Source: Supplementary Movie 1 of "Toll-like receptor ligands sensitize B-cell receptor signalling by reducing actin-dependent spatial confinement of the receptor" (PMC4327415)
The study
The authors label individual BCRs on mouse B cells, follow them by single-particle tracking, and ask whether Toll-like receptor ligands and the actin cytoskeleton affect how the receptors move in the plasma membrane.

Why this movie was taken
It is the resting-cell reference, to be compared with cells given LPS or CpG DNA. Primary mouse splenic B cells were cultured overnight with the survival cytokine BAFF alone, then attached to a coverslip coated with non-stimulatory anti-MHCII antibody. A limiting amount of biotinylated anti-IgM Fab plus streptavidin quantum dots (655 nm) labels mostly single surface IgM receptors, so each bright spot is normally one receptor; quantum dots blink. The surface facing the coverslip is imaged by epifluorescence at 33 frames per second for about 10 s. The left panel appears to be the raw fluorescence and the right the same view with computed tracks overlaid. In the paper's figures cyan marks tracks classified as free; blue is not defined there and presumably marks confined tracks. No clock or scale bar is visible.

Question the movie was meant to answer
How do individual IgM receptors move on a resting B cell, and how much area does each one cover?

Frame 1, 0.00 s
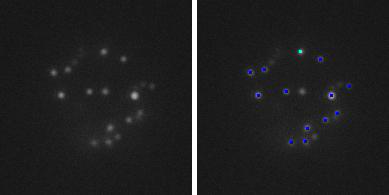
A resting B cell carries very many IgM receptors, each a membrane-bound antibody paired with the signalling chains Igα and Igβ, and the quantum dots mark only a sparse sample of them. Known work describes these receptors as diffusing in the lipid bilayer while the cortical actin network beneath, linked to the membrane by ezrin-family proteins, acts as a fence that limits how far they wander. That restraint is thought to hold down spontaneous signalling through receptor encounters, while weak tonic signalling keeps the cell alive. This cell has had only BAFF, a survival signal, and the anti-MHCII coat holds it without engaging its receptors, so the movie probes baseline mobility before LPS or CpG.

At this moment the labelled receptors are dispersed over the roughly round face of one cell, as some 16 to 18 separate spots with no large cluster or central cap, as expected without antigen. One much brighter spot may be two receptors too close to resolve, or more than one dot; the faintest are probably out of focus or blinking. Thirteen or so carry track marks, only one classed as free and the rest presumably confined. Those classes come from the whole tracks; a single frame cannot show motion yet.

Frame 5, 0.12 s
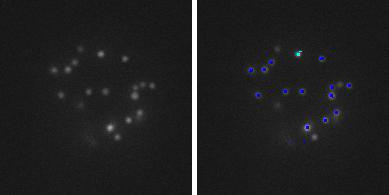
Over about a tenth of a second, the receptors on this resting cell already differ in mobility. The receptor classed as free drifts by roughly half a spot's width over several frames, leaving a short track, while most others barely leave their starting positions. Thermal motion in the lipid bilayer probably drives both. The slower receptors may be held by the actin fence or by attachments to the cortex, but so few steps cannot separate true confinement from slow diffusion, and the smallest shifts are within localization error.

The receptors that seem to come and go are mostly quantum dots blinking: one near the cell centre goes dark and returns at the same place, so that receptor hardly moved meanwhile. Two near the lower edge also fade out; blinking or loss of focus is likelier than internalization at this speed. The brightest spot dims without visibly splitting, which fits one of several dots switching off but does not prove it.

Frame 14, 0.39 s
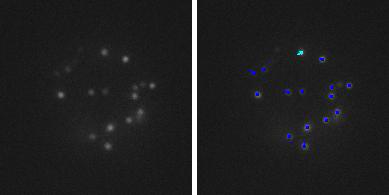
Individual IgM receptors on this resting cell take short, back-and-forth steps, as expected of thermal diffusion rather than directed transport. The receptor classed as free first edges one way, then reverses, so its track folds into a compact patch; free motion still covers little area in a quarter of a second. At least two receptors presumed confined, one at the upper-left edge and one near the cell centre, shift by a comparable amount, while most neighbours stay within a fraction of a spot. Since the neighbours stay put, this is not whole-cell drift; perhaps these two are exploring gaps in the actin fence, but that is a guess.

Two receptors near the lower edge reappear, roughly a spot's width from their earlier track marks if they are the same molecules. Their return favours blinking or focus over internalization, and suggests they moved while dark. The formerly brightest spot stays dimmer and in place, still without splitting.

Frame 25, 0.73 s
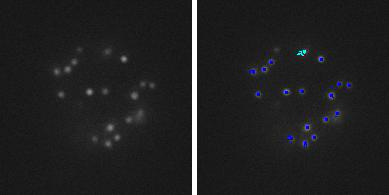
Receptors on this resting cell keep the same split in mobility: most jitter within patches narrower than their spots, while the receptor classed as free widens its range. That receptor goes dark for about a tenth of a second, returns close to where it vanished, then steps sideways and partly back, so its track spreads by random walk rather than transport. A receptor at the lower edge also covers a broader patch despite being presumed confined, so confinement probably limits range without stopping motion.

The receptor beside the free one blinks off and returns almost in place, as do members of a row along the upper-left edge, which suggests local restraint, probably by cortical actin. On the right side, one of two neighbouring receptors disappears, reappears and disappears again near the same point, favouring blinking over merger with its neighbour. No lasting cluster forms, consistent with the absence of antigen.

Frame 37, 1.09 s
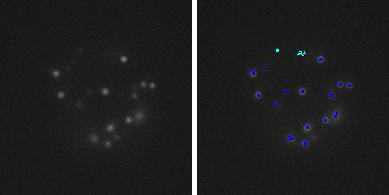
Most labelled IgM receptors on this resting cell still hold their places a second into the movie, and the main change is which quantum dots are lit. On the right side, one receptor stays dark for about a fifth of a second, then returns almost where it vanished. Its neighbour also goes dark briefly and comes back in place, so neither travelled far. This persistence fits restraint by the actin cortex, though slow diffusion remains possible.

The free receptor fades and its track stops growing, probably through blinking or defocus, so its pause says nothing about capture. A faint receptor near the upper-left row now also carries a free track but barely shifts while flickering, so that class need not mean wide travel over a quarter of a second. Near the lower-right edge, a track lengthens slightly within a broad, blurred spot. Overlapping receptors or defocus could mimic movement there, so real diffusion is uncertain.

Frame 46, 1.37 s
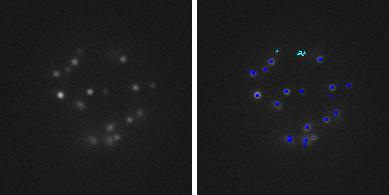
Receptors on this resting cell stay within narrow territories, and a step out is usually followed by a step back. The receptor at the upper-left edge shifts inward by about half a spot's width, then drifts back to near its starting place, as expected of a diffusing molecule held locally, perhaps by the actin fence. Its row neighbours and one receptor near the cell centre light up again almost in place.

On the right side, an apparent one-spot jump is really two receptors: both are lit together briefly, then the lower goes dark as the upper persists. The blurred spot at the lower left also resolves into two lobes that light unequally, so the broad track there may partly reflect emitters alternating. The lower-edge receptor beside it is a single spot, and it moves more than half a spot's width inward, toward another receptor. The two stay resolved, so this is real movement.

The first free receptor stays nearly dark and the second barely moves, so this interval adds little about free range.

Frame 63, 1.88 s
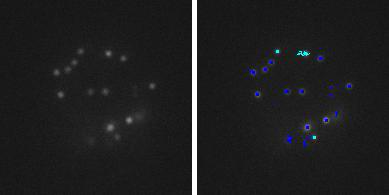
Receptors on this resting cell show one clear difference in reach. The first free receptor, nearly dark at the start, relights just beyond the far end of its old track, then works back over about a third of a second, widening its range by roughly a spot's width. It probably kept diffusing while dark, so the earlier pause was not capture. Its confined neighbours relight almost in place, probably held by the cortex.

At the lower edge, the receptor that had started toward its neighbour closes a gap of nearly two spot widths in about half a second. Both are lit as it approaches, so this is real travel by a receptor whose track is presumed confined. From about 1.7 s only one spot shows, at the neighbour's position, either because the arriving dot went dark or because the two now overlap. This fits a chance encounter, with no evidence of a lasting complex. A free track starts at that site but hardly moves.

On the right side, two receptors shine together repeatedly and a third appears nearby. All three are nearly dark by the end, more likely from blinking or defocus than internalization.

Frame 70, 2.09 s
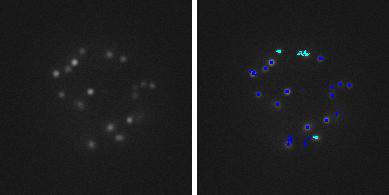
Confined receptors on this resting cell can make quick excursions without leaving home. The receptor at the upper-left edge jumps inward by about half a spot's width, stays there for one or two frames, then returns, much as it did earlier. Two such returns favour a bounded territory, perhaps an actin-fenced compartment, over slow unrestricted diffusion, while its row neighbours stay put.

The lower-left receptor brightens and its position creeps nearly a spot's width toward the cell edge over several frames. Real diffusion is plausible, but the paired emitters seen there earlier could mimic it.

Where the two lower-edge receptors met, the signal becomes nearly twice as bright for about a tenth of a second, then stretches along the edge in the last two frames. Overlap of two lit receptors that start to part would explain both, though dot flicker could contribute. The upper-left free receptor goes dark and returns slightly displaced, while the first free receptor barely moves.

On the right side, two darkened receptors relight in place, supporting blinking over internalization. A blurred receptor also appears left of the cell centre, probably by blinking on or entering focus.

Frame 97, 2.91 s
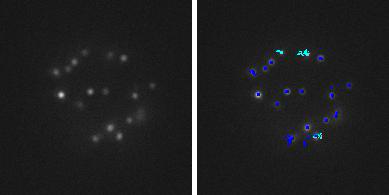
Receptors on this resting cell sort further into fixed and roaming molecules, even side by side. At the lower edge, the merged signal parts into two receptors. One stays put while the other moves more than a spot's width along the edge, swings inward, and comes back to overlap its neighbour by 2.9 s. Both are lit together through most of this loop, so it is true diffusion rather than emitters alternating. The roamer leaves on the side opposite the one from which a receptor arrived, so it has probably passed its neighbour without binding, although identity through the overlap is inferred. The upper-left free receptor, previously almost still, shifts more than half a spot's width along the edge and stays there. The first free receptor makes an excursion toward the edge and returns, with little net travel.

At the lower left, two lobes briefly light together, so the broad track there is weak evidence for one wide-ranging receptor.

Most others remain local. One beside the cell centre relights in place, and four on the right blink at fixed sites, consistent with cortical restraint. A receptor on the left flares without moving, more likely dot flicker than clustering.

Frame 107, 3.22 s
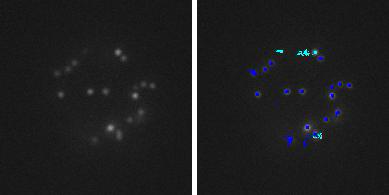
The free receptor on this resting cell makes its longest sustained move so far, which shows how much more membrane a roaming receptor can cover than a confined one. Over roughly 0.15 s it shifts by about one spot's width along the cell edge toward its confined neighbour, then stays near its new position to the end. The positions in between favour one diffusing molecule, though a second dot lighting nearby could contribute, since it brightens as it goes. The pause could be chance, or a new actin-bounded zone. The neighbour holds its place and both spots stay separate, so proximity alone gives no evidence of association.

The upper-left edge receptor drifts inward by about a third of a spot's width and dims there, well within its territory. The flared receptor on the left dims in place, consistent with dot flicker. At the lower edge, the bright merged signal lengthens and by the end shows two spots, with the roamer now on the inner side of its neighbour. It is still diffusing close around that receptor without sticking to it. The receptors on the right keep blinking at fixed sites.

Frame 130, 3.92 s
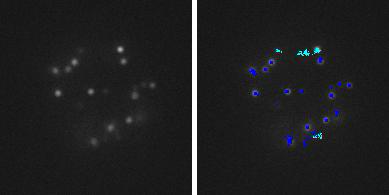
The free receptor and its confined neighbour on this resting cell come close and then part, as expected of a chance encounter without antigen to hold them. The free one moves most of a spot's width further along the edge within about 0.12 s, until the two nearly touch. It then jitters back and forth with smaller net travel, while the neighbour drifts roughly half a spot's width inward and the gap reopens. Its further travel weakens my idea that it had settled into a new actin-bounded zone.

The upper-left free receptor shifts back toward the nearby row and stays there, so its earlier move along the edge was not escape. The receptor on the left, fixed for seconds, moves about half a spot's width outward over the last quarter second. It may be loosening from a cortical tether or exploring its compartment; whether it returns will help tell.

The lower-edge roamer swings around the inner side of its neighbour, about a spot's width away, while both are lit and the neighbour holds still. This is a second receptor with real mobility. Both dim in the last frame, probably through blinking, and most other receptors flicker in place.

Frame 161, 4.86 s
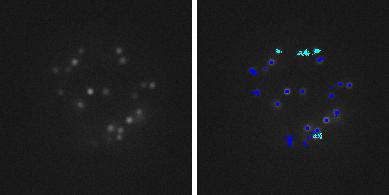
The free receptor on this resting cell settles down: after its run along the edge it only jitters within about half a spot's width for nearly a second. Its confined neighbour blinks but stays close by, still resolved. One receptor can evidently alternate long steps with local dwelling, so my actin-bounded zone regains some support, although a random walk can also linger by chance.

The receptor on the left stays in its outer position and edges further out, then returns inward late, by nearly a spot's width in about a tenth of a second. It passes through positions in between and ends about half a spot's width along the edge from its first site, dimmer. Exploration of a bounded territory explains this better than release from a tether, though a faint second dot is possible. The upper-left edge receptor swings outward, inward, and part of the way out again, within about half a spot's width either way.

The lower-edge pair relights as one elongated spot, overlaps, then separates until more than a spot's width lies between the two, so they meet and part again. The lower-left signal, now a single spot, moves nearly a spot's width outward and back through intermediate positions, which favours real diffusion there. Receptors near the centre and on the right mostly relight in place.

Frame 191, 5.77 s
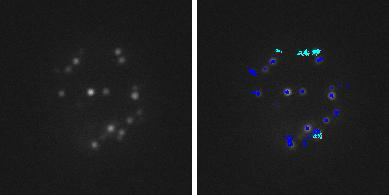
The free receptor on this resting cell keeps diffusing but stays in the stretch of edge it reached earlier, so its settling was local dwelling rather than arrest. It swings toward its confined neighbour, reverses over about 0.3 s by roughly a spot's width, then steps partly back. That is wider than the half-spot jitter I last described. The neighbour barely shifts and they stay resolved, again without evidence of association.

The upper-left edge receptor moves outward by about half a spot's width and goes dark. A much dimmer spot then shows nearer its usual place. Either the receptor came back, so that its territory, perhaps actin-fenced, extends on both sides, or a faint second dot sits there. The left receptor remains near its inner site, leaving both compartment exploration and a second dot possible.

The lower-edge roamer lingers on the inner side of its neighbour, about a spot's width away and still resolved from it. Three receptors, two at the right edge and one below the cell centre, go dark and their tracks end. Long blinking or defocus is likelier than internalization. The lower-left signal moves outward and part of the way back as one flickering spot, so real movement is likely there.

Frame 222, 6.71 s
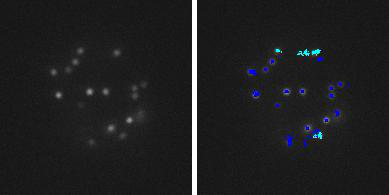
Confined receptors on this resting cell keep revisiting the edges of small territories instead of escaping them. The upper-left edge receptor drifts outward by nearly half a spot's width over about 0.5 s and stays there. The left receptor shifts late by about half a spot's width, outward and along the edge, to a place it had not occupied before, which fits wandering within a small territory, although it brightens as it shifts, so a second dot remains possible. The bright receptor near the cell centre dims, relights about a third of a spot aside, and then comes partly back. Close neighbours hold still, so the whole cell is not sliding; local actin fencing is a plausible restraint.

The free receptor swings about half a spot along the same stretch of edge, continuing its local dwelling, while its neighbour shifts inward and back by half a spot's width, blinks and ends dark. At the lower edge, the roamer moves from the inner side of its neighbour to beside it, toward the cell's rim, by more than half a spot's width. Its neighbour is mostly dark by then but was lit with it earlier, so this is real movement rather than alternation.

The three receptors that went dark all relight near their old sites, so they had not been internalized.

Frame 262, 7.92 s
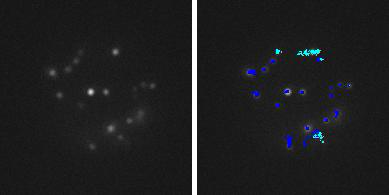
The free receptor on this resting cell wanders back along the edge, into the gap between its earlier and later ranges, so the stretch where it dwelt has no firm boundary. It jitters for about half a second, backs away from its neighbour by roughly half a spot's width by 7.71 s, then partly returns. This weakens my actin-bounded zone; a random walk that lingers and doubles back is enough.

The neighbour relights slightly outward, stays nearly still, then goes dark. It and the right-edge receptor receive free marks while hardly moving, so a short free label after a blink is not wide travel.

At the lower edge, the roamer moves about one and a half spot widths toward the rim in 0.4 s, through positions in between. It has now been on every side of its slower neighbour. Both show together at 7.10 s and repeatedly afterwards, so the later apparent jumps between the two sites are blinking, while the outward run is real movement. The lower-left signal also moves about half a spot outward. Most other receptors flicker near their usual sites, consistent with local restraint.

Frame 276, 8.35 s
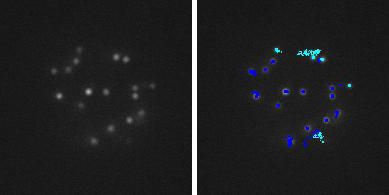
The free receptor on this resting cell turns off its usual path: instead of shuttling along the edge, it moves inward toward the cell's interior by about a spot's width in about 0.35 s, with the largest step at the end. Part of that move follows a brief dark spell. This inward step further weakens my actin-bounded zone, since the strip it seemed to follow has no firm inner border, though whether it comes back is still open. Its neighbour relights and holds still, so the cell is not sliding, and the two remain resolved.

The left receptor slides most of a spot's width along the edge and slightly outward, then comes back to where it began the interval. Such a quick return fits wandering within a small bounded territory.

At the lower edge, the roamer and its slower neighbour are lit together at 8.07 s, then the neighbour goes dark, so the two sites are separate receptors blinking independently. The lower-left signal dims and relights inward, reversing its last shift. Receptors on the right blink at fixed sites, consistent with local restraint.

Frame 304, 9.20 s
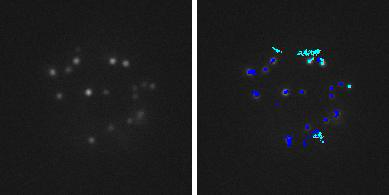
The free receptor on this resting cell does not return to its old strip along the edge. It dwells inside it for about 0.7 s, then steps further inward and away from its neighbour by roughly two-thirds of a spot's width between 9.04 and 9.20 s. A pause followed by a large step fits a random walk; hopping over an actin barrier could look the same. This answers the question I left open and further weakens a fixed zone.

The neighbour, which I had called confined, drifts inward by about half a spot's width, mostly by 8.77 s, and stays there, so its recent free marks now include real movement. The two shift at different times while other receptors hold still, arguing against whole-cell sliding or a shared complex.

The upper-left free receptor moves outward by nearly a spot's width and by 8.77 s has come only about halfway back. The lower-edge roamer wanders over most of a spot's width on the rim side of its slower neighbour; the two blink independently and both end dark. Receptors on the right and below the centre blink in place, consistent with local restraint.

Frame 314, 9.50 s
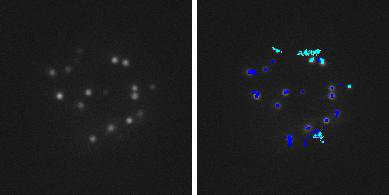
The free receptor on this resting cell partly reverses its inward trip: it works back toward the edge and its neighbour by about half a spot's width up to 9.41 s, then slips inward again by about a third. It remains inside its old strip, but pausing, leaving and doubling back suits a random walk better than one hop over an actin barrier. Its neighbour barely shifts and they stay resolved, so nothing suggests they are bound together.

The upper-left free receptor slides about a third of a spot along the edge as it flickers. At the lower edge, the roamer shows on the rim side until about 9.3 s and then goes dark, and by 9.41 s its slower neighbour is lit instead, about one and a half spot widths away. With no position in between, this is blinking of two receptors rather than a jump. The receptor below the cell centre and the right-hand pair relight in place, and the lower-left one nearly so, fitting local restraint, probably cortical, and blinking over internalization.

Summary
On a resting B cell, IgM receptors diffuse in the membrane. From other work, the cortical actin network beneath limits their range and helps keep signalling low without antigen (PMC6591008, PMC6978525). In this movie the labelled receptors stayed dispersed, and most held small patches for nearly 10 s. Two clearly roamed. The upper-edge one took short reversing steps (0–1.1 s), went dark, and relit further along. It ran along the edge up to a slower neighbour (2.9–3.4 s), dwelt there, wandered back (by 7.92 s), moved inward (8.2–9.20 s) and partly reversed. The lower-edge one approached a nearly still neighbour (1.3–1.7 s), overlapped it, emerged beyond it, moved round its inner side (3.2–6.5 s) and ran out toward the rim (6.7–7.0 s). Its path through the overlaps is inferred, but the two were often lit separately together. Neither roamer visibly bound its neighbour. Dots at many sites went dark and relit nearly in place, favouring blinking over internalization. Two emitters confuse the early lower-left track. No lasting cluster formed.

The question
The movie answers the question partly. Taking the half-maximum width of a spot as the unit, about a twentieth of the cell face, about nine receptors stay within a third of a unit, close to the localization limit. About five others cover roughly half to a little over one, and the upper-left free receptor nearly two. The two roamers each cover about four along their longest direction and two to three across. The upper roamer's mean squared displacement grows nearly in proportion to time up to about 2 s, as in free diffusion. That of the upper-left edge receptor rises quickly and then flattens, as in confinement. Comparing 0.00, 3.22, 6.71 and 9.50 s shows this best, with fixed receptors in the centre and on the right as reference; they drift together by under a fifth of a spot. Without a scale bar I cannot give true areas or diffusion coefficients. Track classes are imperfect: the lower roamer's early path is marked as presumed confined, and some free marks hardly move. One cell with two roamers gives no reliable fractions. Actin's role, and any effect of LPS or CpG, is untested here.

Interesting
First, receptors with very different mobility sit side by side. The upper roamer alternated dwelling with longer runs, and its neighbour moved mostly in short episodes. Receptors may switch between restrained and mobile states, perhaps as actin remodels. Confidence is low to moderate, because random walks also linger. Test with long tracks on non-blinking dyes, hidden Markov analysis and simultaneous actin imaging.

Second, the upper-left edge receptor made repeated excursions of about half a spot and came back (1.37, 2.09 and 4.1–4.5 s), while its home patch crept outward later. It may occupy a small elastic or fenced territory. The early returns are fairly certain; their cause is not, and a faint second dot may sit in the same patch. Test whether latrunculin or ezrin inhibition abolishes them.

Third, each roamer spent most of the movie close to one slower receptor, within about two spot widths at the lower edge after 1.7 s and two and a half at the upper edge after 3 s. They may share a larger compartment or interact weakly, but confidence is low: with few labels and one cell, chance is enough. Test by comparing pair distances with independent random walks across many cells, using two-colour labelling to keep identities.

